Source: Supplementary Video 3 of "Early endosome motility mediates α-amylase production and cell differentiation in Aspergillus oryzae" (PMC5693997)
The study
The authors label early endosomes, organelles of the endocytic pathway, in living A. oryzae hyphae, examine how they behave and whether this depends on the cytoskeleton, and study their role in the physiology of the fungus.

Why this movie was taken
It is part of a set of drug treatments testing the cytoskeleton. The cells express EGFP-AoRab5, the fungal Rab5 small GTPase fused to EGFP, as the early endosome marker (white on black here). This hypha was treated with nocodazole (100 µg/ml, from a stock in DMSO), which inhibits microtubule polymerisation; the treatment movies were taken about 30 min after adding the drug. A companion movie shows the DMSO solvent control. Single panel, fluorescence only, taken on a Leica SP8 microscope with a 100× objective. The printed clock runs from 0 to 14.84 s over 113 frames, about 0.13 s apart. Scale bar 5 µm. The paper does not say which end of the hypha in view is the tip.

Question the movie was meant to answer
How do EGFP-AoRab5-labelled early endosomes behave over time in a hypha treated with nocodazole?

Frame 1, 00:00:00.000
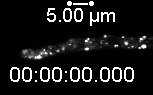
This hypha carries early endosomes, the first sorting stations for material taken in by endocytosis. EGFP-AoRab5 marks them because active, GTP-bound Rab5 sits on their membrane, where it recruits the effectors for tethering and fusion; inactive Rab5 is extracted to the cytosol, which probably contributes to the faint haze between the spots. In other filamentous fungi, such as Aspergillus nidulans and Ustilago maydis, early endosomes run long distances in both directions along microtubules, with kinesin-3 driving them toward plus ends and dynein toward minus ends, at a few micrometres per second. They can also carry other cargo along the hypha. Nocodazole blocks tubulin polymerisation, so dynamic microtubules shrink without regrowing; the test is whether the endosomes still travel once these tracks are compromised.

About 30 min into treatment, Rab5 is still on membranes: discrete puncta are spread along the roughly 2.5 µm wide hypha, so the drug has not abolished the compartment. Small puncta crowd the rounded end, which may be the tip, while brighter spots, some paired or clustered and several near the cell edge, lie farther along. Those could be endosomes stalled together, enlarged ones, or neighbours too close to resolve. One frame cannot show whether any are moving, and microtubules are unlabelled, so their loss is inferred.

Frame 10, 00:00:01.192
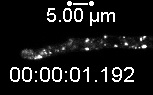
Most early endosomes are staying put, but at least one small one is still travelling. Over 1.2 s, the brighter ones away from the rounded end shift by only about 0.3 µm or less, whereas motor runs at the speeds known from other fungi would carry them a few micrometres. This fits widespread loss of microtubule tracks. From about 0.7 s, however, a faint Rab5 punctum leaves the side of a bright endosome at one cell edge and moves along that edge, away from the rounded end, by roughly 1.5 µm in 0.5 s. At 2-3 µm/s this looks like a motor run, so a few tracks probably survive. Beyond the signal-poor patch, a small punctum moves the same way by about 0.6 µm, more slowly.

The stalled endosomes are not frozen. A doublet beside the signal-poor patch repeatedly changes orientation, its two lobes separating and merging without leaving the spot. This looks like confined, probably passive jostling, perhaps of two tethered endosomes; the merging need not be fusion, since the lobes separate again. The patch is probably a nucleus or vacuole restricting endosomes to the cell periphery. At the rounded end, small puncta are too dense to track individually.

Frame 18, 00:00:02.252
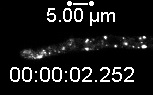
The larger early endosomes remain held in place over this second interval. The bright ones away from the rounded end finish within about 0.2 µm of where they began, and for most of them net displacement has hardly grown with more observation time. Crowding or tethering probably confines them, perhaps by the cortex, actin or surviving microtubule remnants. Their retained Rab5 signal suggests that the defect lies in transport rather than in membrane identity.

The small traveller at the cell edge advances a little farther and is lost in the haze by about 1.5 s. Beyond the signal-poor patch, another small endosome moves about 0.5 µm farther from the rounded end in under 0.3 s and stops beside a neighbour, fast enough for a brief motor run. So a few small endosomes still move while the large ones do not.

The doublet beside the signal-poor patch keeps rearranging locally: a dimmer lobe stands out alongside the brighter one around 1.6-1.7 s, then the signal becomes compact again. Reorientation or a small endosome shifting in depth would explain this as well as contact or fusion. The crowded rounded end is still unresolved.

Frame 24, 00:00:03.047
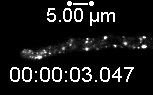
A second small early endosome runs along the cell edge while the larger ones stay confined. It leaves the side of the bright endosome at that edge at about 2.3 s and moves some 1.3 µm away from the rounded end by 3.0 s, at roughly 1.7 µm/s, ending beside a dim stationary punctum. An earlier small endosome ran along the same stretch in the same direction, so both probably used one surviving microtubule, though the track is not labelled and actin remains possible.

The large endosomes flanking the signal-poor patch lie within about 0.2 µm of their positions at the start of this interval. The patch itself stays free of Rab5 puncta, which fits a nucleus or vacuole pressing endosomes against the cell edge.

Across the hypha from where the small one set out, an oblique two-lobed pair swings round and resolves into two clear puncta about 0.7 µm apart across the hypha. Two endosomes jostling or rotating explain this better than motor transport; fission cannot be excluded. A bright endosome beyond the patch briefly elongates and then rounds up again. At the rounded end, no punctum can be followed as a traveller.

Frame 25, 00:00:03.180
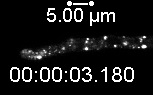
The larger early endosomes are still held in place, but this step lasts only 0.13 s. A motor run at the speeds known from other fungi would cover just 0.3-0.4 µm in that time, so it adds little to the case for lost transport. The endosomes flanking the signal-poor patch stay within about 0.1 µm of their previous positions.

What changes is local arrangement. The bright endosome beyond the patch goes from a compact spot to an elongated body with a dimmer lobe on one side, while its centre barely shifts. Two endosomes rotating around each other, or a small neighbour coming into focus, would probably do this; budding or a change in membrane shape is possible, and fast jiggling during the scan could also distort the outline. Farther along, two clustered puncta draw closer together, which shows contact at most, not fusion. The pair aligned across the hypha remains separate.

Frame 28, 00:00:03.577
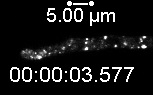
The larger early endosomes still jostle in place rather than travel. In 0.4 s a motor run at the speeds known from other fungi would cover roughly a micrometre, yet the endosomes flanking the signal-poor patch shift by about 0.2 µm or less. Near the rounded end, the brightest Rab5 body also keeps its position while smaller puncta flicker around it, so at least this endosome is confined there too.

The endosome beyond the patch has an irregular, lobed outline that changes at the next time point, then becomes a more compact, oblique rod for the last two. Its centre barely moves. Because the lobe does not extend progressively, a small neighbour slipping out of focus or the body rotating is more likely than a tubule being pulled along a track; fusion cannot be excluded. A dim punctum at the opposite cell edge fades in place, probably by moving in depth. The pair aligned across the hypha stays separate.

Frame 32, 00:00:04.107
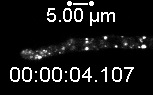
The larger early endosomes remain confined, and the changes are again in their local arrangement: those flanking the signal-poor patch shift by no more than about 0.1 µm in 0.5 s.

The pair aligned across the hypha closes gradually from roughly 0.9 to 0.7 µm, mainly because the inner endosome moves toward its partner. This is slower than motor runs known from other fungi and across the hyphal axis, so jostling or a loose tether is more likely than track-based transport. The two stay distinct, so they have not fused. The endosome beyond the patch turns from oblique to nearly lengthwise, becomes irregular, then looks round, as a rotating elongated body or pair seen end-on would.

At the cell edge near that endosome, a dim punctum brightens again close to where one had faded, which supports movement in depth over loss of Rab5. A faint oblique streak, about 1 µm long, appears beside the aligned pair; it could be several dim endosomes or a small one moving during the scan, so short movements of small endosomes cannot be excluded.

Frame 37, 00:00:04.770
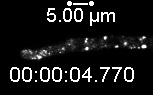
Two small early endosomes set off together beyond the signal-poor patch while the larger ones stay confined. From about 4.4 s, two Rab5 puncta at the cell edge move in tandem away from the rounded end, each by roughly 0.9 µm in 0.4 s. At about 2 µm/s and with one following the other, they probably share a surviving microtubule. Their identity between frames rests on proximity, but both advance at each time point, which neighbours blinking in and out of focus would not do. The large endosomes flanking the patch shift by less than about 0.2 µm.

The pair aligned across the hypha draws together until its Rab5 signals join at about 4.5 s, and they remain bridged at the end. Two lobes are still discernible, so this shows contact or overlap below the resolution limit. Rab5 effectors could be tethering them, but chance collision of two confined endosomes would look the same.

One endosome at the cell edge beside the patch changes from round to slightly elongated along the hypha without leaving its place, probably by rotating or overlapping a small neighbour. The faint streak beside the aligned pair has broken into haze without yielding a traveller.

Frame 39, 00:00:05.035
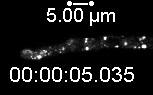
The small early endosomes that had set off in tandem close up: the trailing one covers about 0.7 µm in 0.27 s, still away from the rounded end, and overlaps its leader, which has slowed. The row of three small puncta at the cell edge therefore reads as two. The trailing one keeps the speed of a motor run, and a leader that has detached from its track or met an obstacle would be caught in this way. Overlap does not show fusion.

The larger endosomes stay confined, shifting by no more than about 0.1-0.2 µm, against the half to one micrometre expected of an uninterrupted motor run at the speeds known from other fungi.

The pair that had drawn together across the hypha stays bridged, with two Rab5 lobes still roughly 0.6 µm apart. Contact has therefore not led to visible fusion, though a loose tether remains possible. Beside the signal-poor patch, the elongated endosome at the cell edge swings from oblique to nearly lengthwise and becomes more tapered without moving off. Rotation or a small overlapping neighbour explains this better than a tubule being drawn out.

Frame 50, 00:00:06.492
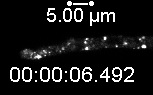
The brief run of small early endosomes ends early in this 1.46 s interval. One punctum moves on by about 0.3 µm in a single step and by about 5.3 s can no longer be separated from the stationary punctum next to the bright cluster; another stays behind on the same edge and dims. Travel therefore stops after roughly 2 µm, as it would where a surviving microtubule is short or a motor detaches. The larger endosomes remain confined: the three flanking the signal-poor patch end within about 0.1 µm of where they began.

The pair aligned across the hypha comes apart again: its bridged Rab5 signals separate by about 5.8 s, and the two puncta end roughly 0.8-0.9 µm apart. Their contact was therefore reversible, which argues against fusion and for collision or, at most, a loose tether. The tapered endosome at the cell edge turns compact by about 5.6 s and stays in place, as a rotating body or a neighbour leaving focus would. Meanwhile, the endosome beyond the patch stretches lengthwise from about 5.8 s and later looks dimmer and irregular, with little shift of its centre, probably through tilting or movement in depth.

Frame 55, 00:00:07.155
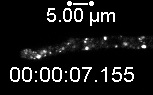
The early endosomes stay confined. Over 0.66 s, those flanking the signal-poor patch shift by only about 0.1 µm, against one to two micrometres for an uninterrupted motor run at the speeds known from other fungi.

The pair aligned across the hypha, which had come apart, draws in again from about 0.8 to under 0.7 µm but remains two puncta. Its repeated approach and separation suggest jostling in a shared pocket or a loose tether, rather than steady progress toward fusion.

The endosome beyond the patch becomes dimmer and broader while its centre barely moves, so it is probably sinking out of focus; Rab5 loss would dim it without obviously broadening it. At the opposite cell edge, a faint punctum brightens and fades in place, also consistent with movement in depth.

Farther along, a dim punctum appears beside the clustered pair during the last 0.13-0.26 s. No approach is visible, so entry into focus is likelier than arrival, though a short hop remains possible.

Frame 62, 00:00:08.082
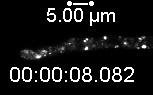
The early endosomes remain confined, and the interval clarifies two earlier ambiguities. Over 0.93 s, those flanking the signal-poor patch shift by about 0.2 µm or less, whereas an uninterrupted motor run at the speeds known from other fungi would cover two or three micrometres.

The endosome at the cell edge beside the patch, which earlier swung and tapered, bends, becomes compact again, then resolves into two lobes about 0.5 µm apart in the last two time points. It is therefore probably two closely apposed endosomes turning in place, rather than one elongated body, although fission or a constricted shape cannot be excluded.

The endosome beyond the patch, which had dimmed and broadened, is compact and brighter again by about 7.4 s and stays so. This supports movement in depth over Rab5 loss.

The pair aligned across the hypha tilts obliquely and nearly joins around 7.7 s, yet ends as two puncta roughly 0.6 µm apart, still without evidence of fusion.

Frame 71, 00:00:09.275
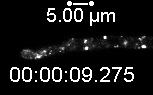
The early endosomes remain confined for another 1.2 s, with the bright ones along the cell edges ending within about 0.1 µm of where they started.

The two-lobed endosome beside the signal-poor patch closes into one compact spot by about 8.5 s, lengthens and turns, then ends as two distinct puncta 0.6-0.7 µm apart. This reversal supports two neighbours turning or passing over one another in depth, rather than a fission under way at the previous time point. The pair aligned across the hypha draws into a bridged body, but earlier separations caution against calling this fusion.

The endosome beyond the patch becomes diffuse, then irregular, without moving away, again probably through tilting or movement in depth.

At the opposite cell edge, a dim punctum shifts roughly 0.4 µm along the hypha within 0.4 s, then stays put. This could be a brief hop on a surviving microtubule, passive drift, or one neighbour fading as another brightens; it does not become a sustained run.

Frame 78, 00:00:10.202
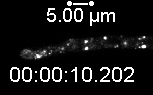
The early endosomes stay confined for another 0.93 s, when an uninterrupted motor run at the speeds known from other fungi would cover two or three micrometres. The bright ones along the cell edges shift by about 0.2 µm or less.

The bridged pair that was aligned across the hypha becomes a single compact spot by about 9.8 s and stays so. Fusion is possible, but earlier separations and the chance of one endosome lying over the other leave that open.

The two-lobed endosome beside the signal-poor patch closes into an oblique rod, turns lengthwise, then shows two lobes again, further evidence for two neighbours turning in place. The endosome beyond the patch briefly shows a short lobe toward the cell edge but is round by about 9.8 s, so no lasting tubule forms.

At the opposite edge, the punctum that may have hopped earlier dims while staying within about 0.3 µm, so it gives no sign of resuming movement along a surviving microtubule.

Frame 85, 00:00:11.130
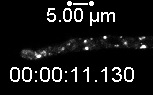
A small early endosome now makes a fast run, so transport is not abolished. From about 10.6 s a faint Rab5 punctum that had been sitting at the cell edge, on the rounded-end side of the compact spot formed by the former pair, moves along that edge away from the rounded end. It covers about 2 µm in 0.5 s without reversing. At nearly 4 µm/s it is much too fast for the passive jostling seen around it, and a motor on a surviving microtubule is the best explanation.

The larger endosomes flanking the signal-poor patch end within about 0.1-0.2 µm of where they began.

The two-lobed endosome beside the patch keeps its lobes distinct, roughly 0.5-0.6 µm apart, while swinging from oblique to nearly lengthwise by about 10.9 s. Two neighbours turning together, perhaps tethered, remains the best explanation. At the opposite edge, the dimmed punctum brightens again and stays in place, which favours movement in depth over Rab5 loss.

Farther along, the endosomes in both clusters draw together, and their Rab5 signals become bridged from about 10.9 s. This shows contact or overlap; the earlier reversals elsewhere argue against assuming fusion.

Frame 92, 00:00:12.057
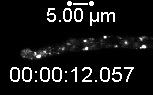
The fast small early endosome ends its run within the first 0.3 s of this interval: it covers roughly another half micrometre and reaches the compact spot formed by the former pair, where it can no longer be told apart. It may have stopped against that larger endosome, fused with it or passed in depth. The larger endosomes stay confined, those flanking the signal-poor patch ending within about 0.2 µm of where they began.

The two-lobed endosome beside the patch closes up. Its lobes overlap by about 11.4 s, the body tilts one way, passes through lengthwise, then tilts the opposite way by 11.8-11.9 s, and it ends as a compact, dimmer spot. This swing around a fixed centre again suggests two neighbours turning in place. One may now lie over the other; earlier reopenings make fusion only a possibility.

At the opposite edge, the small punctum stretches briefly, dims and ends as a faint oblique body in the same place. A faint punctum about 1 µm from the bright endosome at that edge becomes distinct from about 11.8 s. Without a visible approach, entry into focus is likelier than arrival, though a short hop remains possible.

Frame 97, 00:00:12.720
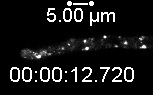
The large early endosomes stay confined for another 0.66 s, when an uninterrupted motor run at the speeds known from other fungi would cover one to two micrometres. Those flanking the signal-poor patch end within about 0.2 µm of where they began. At the cell edge below the bright endosome beyond the patch, however, a very faint Rab5 punctum probably creeps away from the rounded end by a few tenths of a micrometre; it is close to the background, so this is only suggestive.

The endosome that had closed from two lobes stays compact until about 12.5 s, then tilts obliquely and ends as a low body lying along the cell edge. No second lobe reopens, so overlap and fusion of its two members remain indistinguishable. At the opposite edge, the faint oblique body rounds up into a clearer punctum in the same place, again as rotation or movement in depth would produce.

Farther along that edge, the merged cluster resolves into two bodies by about 12.6 s, so at least part of its earlier contact was reversible. A dim punctum flickers between the two clusters without a visible approach, probably hovering near the focal plane, though a short hop cannot be excluded.

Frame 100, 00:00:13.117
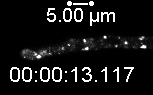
The early endosomes stay confined for another 0.4 s, when an uninterrupted motor run at the speeds known from other fungi would cover roughly a micrometre. Those flanking the signal-poor patch end within about 0.1-0.2 µm of where they began.

The formerly two-lobed endosome beside the patch goes from a low body along the cell edge to a compact spot by about 13.0 s, without reopening. Its members may be stacked in depth or fused; its earlier reversals still favour stacking. The endosome beyond the patch loses its peaked outline and rounds up in place, so again no lasting tubule forms. At the opposite edge, the small punctum dims and partly recovers within about 0.2 µm, consistent with hovering near the focal plane.

Nearer the rounded end, one bright endosome stretches obliquely from about 13.0 s with little shift of its centre. Rotation or a neighbour emerging beside it would explain this; budding is possible but unproven.

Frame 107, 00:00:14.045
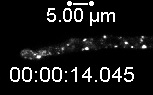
Another small early endosome makes a directional run, the brightest of the movie. A Rab5 punctum becomes distinct beside the bright endosome beyond the signal-poor patch at about 13.25 s, then moves along the cell edge, away from the rounded end, by roughly 1.1-1.2 µm in 0.8 s without an obvious reversal. At about 1.4 µm/s, and in the same direction as the earlier short runs, it fits a motor on a surviving microtubule; actin-based movement is possible, and a stretch of passive drift is unlikely. Faint signal can probably be traced back along the same edge toward the patch for about a second before it brightens, so it more likely passed the bright endosome and rose into focus than budded from it.

The larger endosomes still shift by only about 0.1-0.2 µm. The one nearer the rounded end that had stretched obliquely now tilts the opposite way without leaving, favouring rotation over budding. Farther along, one cluster re-forms as two lobes aligned across the hypha, showing local rearrangement without transport.

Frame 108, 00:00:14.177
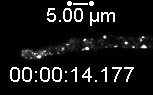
The small travelling early endosome keeps going, which strengthens the case that its movement is directional. In this single 0.13 s step, the Rab5 punctum best matching it by position moves another 0.3 µm or so along the cell edge, still away from the rounded end. That is roughly 2 µm/s, within the motor range known from other fungi, though one step gives only a rough speed. The large endosomes on either side shift by less than 0.1 µm, so drift of the hypha does not explain it. A kinesin or dynein run on a surviving microtubule is plausible; actin-based movement or a lucky passive stretch remains possible.

The formerly two-lobed endosome beside the signal-poor patch now lies lengthwise, with a hint of two lobes about 0.4 µm apart. This favours stacked neighbours over fusion. Farther along, a large Rab5 body shows a short extension toward the rounded end, probably an adjacent small endosome or rotation.

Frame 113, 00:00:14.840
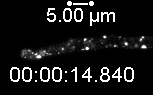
The small early endosome that had been travelling now stalls. Its Rab5 punctum advances about 0.25 µm farther along the cell edge by 14.31 s, then holds within roughly 0.1 µm for about 0.4 s, with the large endosomes in place on both sides. It ends as a broader, dimmer body slightly inward, probably because it sinks in depth while a faint neighbour seen from about 14.44 s persists. A run ending after less than 2 µm would fit a short surviving microtubule or motor detachment.

The formerly two-lobed endosome becomes compact, then tilts obliquely, without a lasting second lobe, so stacking versus fusion stays unsettled. The clustered pair farther along remains two touching bodies.

Over nearly 15 s, the larger early endosomes have kept Rab5 and jostled locally, while a few small ones made brief runs, all away from the rounded end. In the companion DMSO movie, endosomes stream in both directions all along the hypha, so the drug has probably removed most long-range transport and left a residue. Movements in the crowded rounded end remain unresolved.

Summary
Early endosomes sort endocytosed material, and membrane-bound Rab5 marks them by recruiting tethering and fusion effectors. In other filamentous fungi, kinesin-3 and dynein carry them in both directions along microtubules (PMC4148197), which nocodazole depletes. Here the endosomes keep Rab5 on their membranes but mostly jostle in place. From 0 to 14.84 s, the large ones remain within about half a micrometre of their starting positions, with neighbours rotating, overlapping and moving in depth. One pair repeatedly approaches and separates (bridged at about 4.5 s, apart at 5.8 s) before forming a single compact spot from about 9.8 s. Another endosome beside the signal-poor patch shows and loses a second lobe from the start of the movie. A few small puncta are the exception. They make at least six short runs of about 1-3 µm along the cell edges (around 0.5-1.5 s, twice; 2.3-3.0 s; 4.4-5.2 s; 10.6-11.3 s; 13.25-14.3 s), at roughly 1-4 µm/s and always away from the rounded end. Microtubule loss and motor involvement are inferred, since neither is labelled.

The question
In this nocodazole-treated hypha, most resolvable early endosomes do not travel; they jiggle and rearrange locally. The movie answers this clearly for the large endosomes: the frames at 0, 3.577, 7.155, 12.057 and 14.840 s show the same bright bodies at nearly the same sites. For small endosomes the answer is that transport is rare and short, not absent, and those crowded at the rounded end cannot be tracked. The companion DMSO movie supplies the contrast: there, endosomes stream both ways along the whole hypha, and the pattern of puncta is largely rearranged within a second, whereas here it barely changes. This supports microtubule-dependent transport, but one hypha per condition over 10-15 s cannot establish it alone.

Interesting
1. Large endosomes, many near the cell edges, keep their places while some small ones run past. They could be tethered to the cortex or caged by organelles and actin. Confinement is clear; its cause is a guess. Mean-squared-displacement analysis, with actin depolymerised and nuclei, vacuoles and plasma membrane labelled, would help separate these.

2. The small endosomes' runs all go one way. If the rounded end is the tip and plus ends face it, as in other fungi, they would be dynein runs on a few surviving microtubules, with kinesin-3 runs lost. I am confident of the runs, less so of the one-way bias, which rests on about six, and unsure of the motor. Dual imaging with labelled tubulin, higher drug doses and kinesin-3 or dynein mutants would test it.

3. After repeated contacts, one pair remains a single spot at 12.057 and 14.840 s. Stalled endosomes might still fuse, and lasting proximity might even favour it, but overlap in depth is equally possible. Confidence in fusion is low. Fast three-dimensional imaging with photoconvertible membrane or content markers would show mixing.

